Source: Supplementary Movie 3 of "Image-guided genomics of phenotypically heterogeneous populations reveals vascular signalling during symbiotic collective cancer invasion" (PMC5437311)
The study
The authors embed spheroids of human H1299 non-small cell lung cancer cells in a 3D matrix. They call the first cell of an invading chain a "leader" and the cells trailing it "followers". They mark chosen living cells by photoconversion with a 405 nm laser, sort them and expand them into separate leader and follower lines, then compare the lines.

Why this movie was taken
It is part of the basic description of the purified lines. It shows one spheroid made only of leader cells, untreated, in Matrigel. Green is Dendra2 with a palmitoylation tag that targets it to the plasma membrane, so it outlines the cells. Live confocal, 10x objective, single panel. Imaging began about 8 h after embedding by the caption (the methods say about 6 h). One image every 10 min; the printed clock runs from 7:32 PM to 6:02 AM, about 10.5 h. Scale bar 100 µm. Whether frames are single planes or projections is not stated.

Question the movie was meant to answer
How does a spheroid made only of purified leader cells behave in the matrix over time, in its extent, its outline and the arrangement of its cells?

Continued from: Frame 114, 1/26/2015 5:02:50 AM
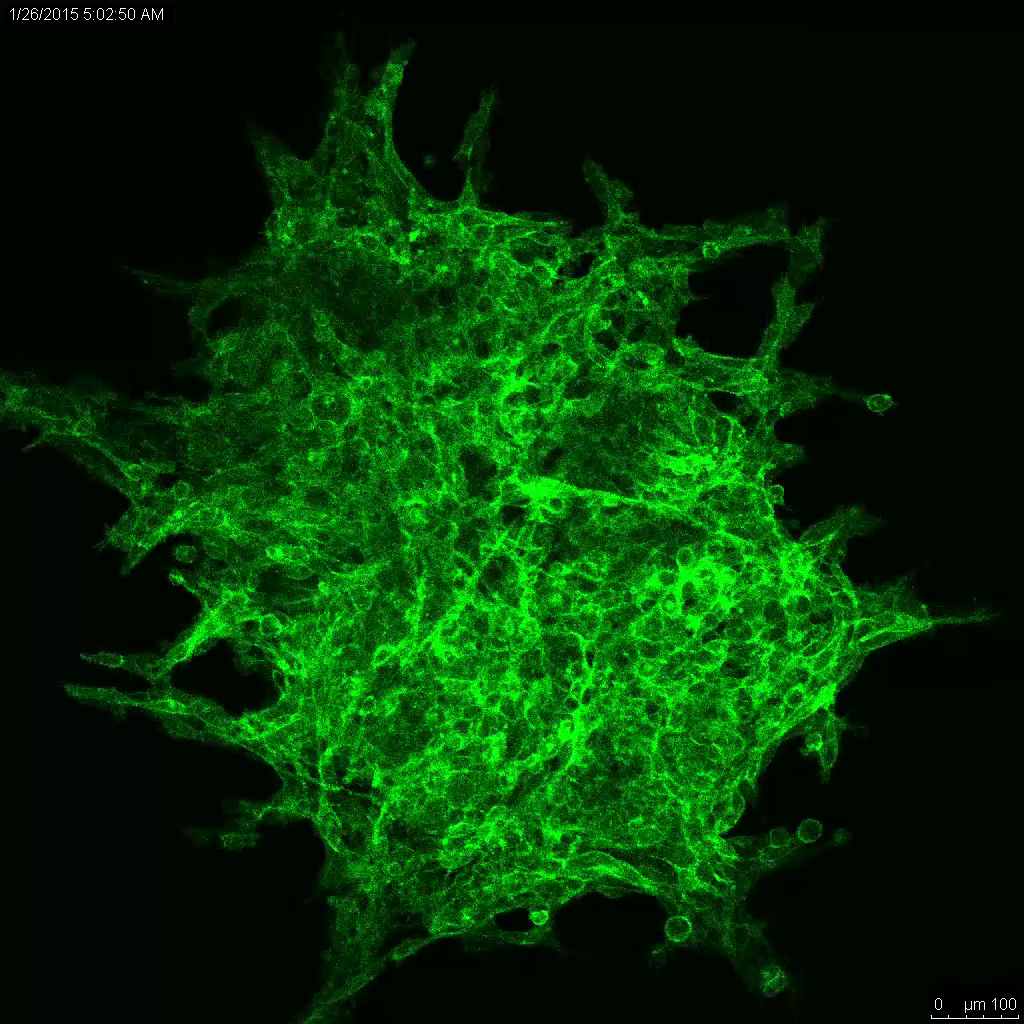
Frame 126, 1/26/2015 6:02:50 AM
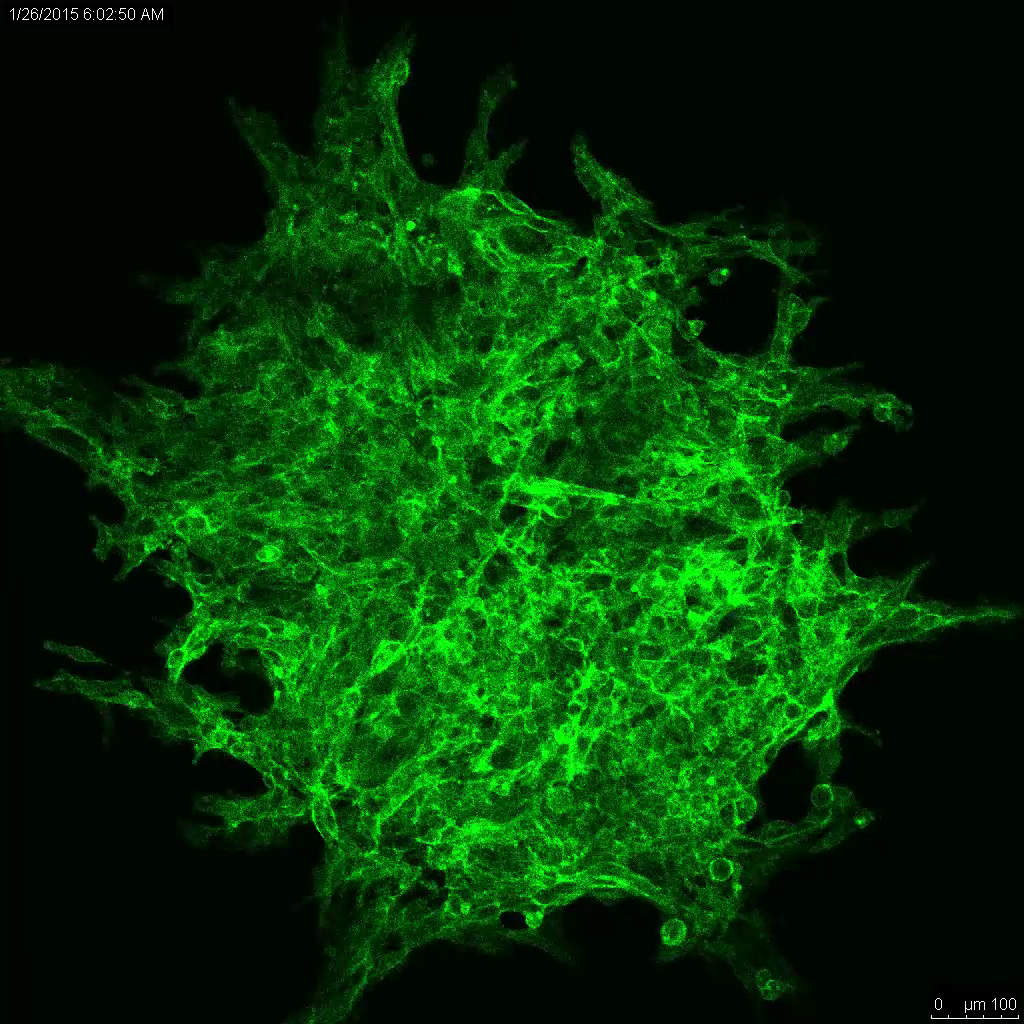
The leader cells finish the movie still invading on several fronts, again pairing pioneer extension with filling from behind. On the right flank, the bulb's thin stalk is replaced by a broad strand that catches up with the round cell, while the tip advances only slightly. A second round cell lies beside it from about 5:32 AM, either a follower-in-position arriving or a daughter. A neighbouring stub grows roughly 65 µm. The far-right strand, which had drawn back, reaches the edge of view again. Cells also fill gaps along the left edge.

Cohesion remains conditional. The re-elongated spindle at lower left moves about 40 µm farther out and seems to lose its link to the mass, whereas the deserters' loop holds. A rounded cell leaves that loop's inner edge for the gap and stays there with a bright spot of membrane label; lost grip or dying is possible. At lower right, three large round cells persist without visible division, one of them since about 3:30 AM, and the lobed cluster at the tip has not respread. Some leaders here may be held up in mitosis or poorly attached.

Over 10.5 h, leaders alone tripled the in-focus area of the spheroid and built a broad, branched mass with few lasting escapes. In this spheroid, purified followers were not needed for chain-like outgrowth, though one movie cannot show how follower spheroids differ.

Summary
Leader cells invade by sending out slender pioneers, following with their cell bodies, and filling in behind with neighbours, some of them newly divided. Actin-driven protrusion and integrin grip are the likely engine, though neither is labelled. At 7:32 PM the in-focus spheroid is an elongated mass of mostly rounded cells flanked by out-of-focus tissue, with a few processes already out. By 9:02 PM the fastest tip extends at nearly 2 µm/min and a cell has let go of the mass; by 10:22 PM whole cells and loose strings move out. The core grows throughout, faster after 11:42 PM, and by 1:02 AM the outgrowths are branched, multicellular wedges. Cells round up and divide, clearly at 12:02, about 2:40 and 3:32 AM. Contacts break and reform: a right-flank arc parts at about 2:02 AM as one of its cells rounds, and another process reaches its cells by 2:22 AM. From then to 6:02 AM older routes broaden while new pioneers emerge. The final mass is broad and many-armed, with few cells apart.

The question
Extent: the in-focus body grows from about 630 by 350 µm to about 950 by 770 µm, a threefold gain in area, with strands leaving the field. Part of this is tissue entering the optical plane: counting the haze, the spheroid starts near 670 by 580 µm and grows about 2.5-fold. Outline: a probably rounded spheroid with a few processes becomes star-like; the initial elongated shape is mainly the optical cut. Arrangement: packed rounded cells become elongated strands with multicellular bases around an interlaced core; detachment occurs but often proves temporary. The 7:32 PM, 10:22 PM, 1:02 AM and 6:02 AM frames show this clearly. In the paper's companion movie, a follower spheroid imaged over the same hours stays round, grows about a third in area and sends out no long strands. That supports a leader-specific behaviour, but it is one spheroid each.

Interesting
First, separated cells regain contact with the mass (right flank, 10:22 PM to 3:42 AM). Contacts may be weak but renewable, so chains could form by reattachment as well as by holding on. I am fairly sure of the renewed contact, less of full separation, because the cells lie over the out-of-focus flank. Image volumes with sparse nuclear labels and an adhesion reporter, then block candidate adhesions.

Second, leaders divide within invading strands, and rounding can coincide with a broken link, as in the right-flank arc. I am confident of four divisions and less sure of others. Not all rounding is mitotic: the lower-left bulb at 3:42 AM re-elongates by 5:02 AM with no division seen. Add chromatin and cell-cycle reporters, and block mitotic entry to ask whether strands then hold.

Third, some leaders seem slow to finish. A cell at the lower-right tip is a smooth sphere from about 2:10 to 3:42 AM, against roughly 50 min for cells that divided, then splits into about three lobes; other large round cells persist to the end. This could be delayed or multipolar mitosis, poor attachment, or death. Leaders are reported to proliferate about 70% slower than followers because of mitotic deficiencies that follower medium corrects (PMC5991406). Test with follower-conditioned medium and a caspase reporter.

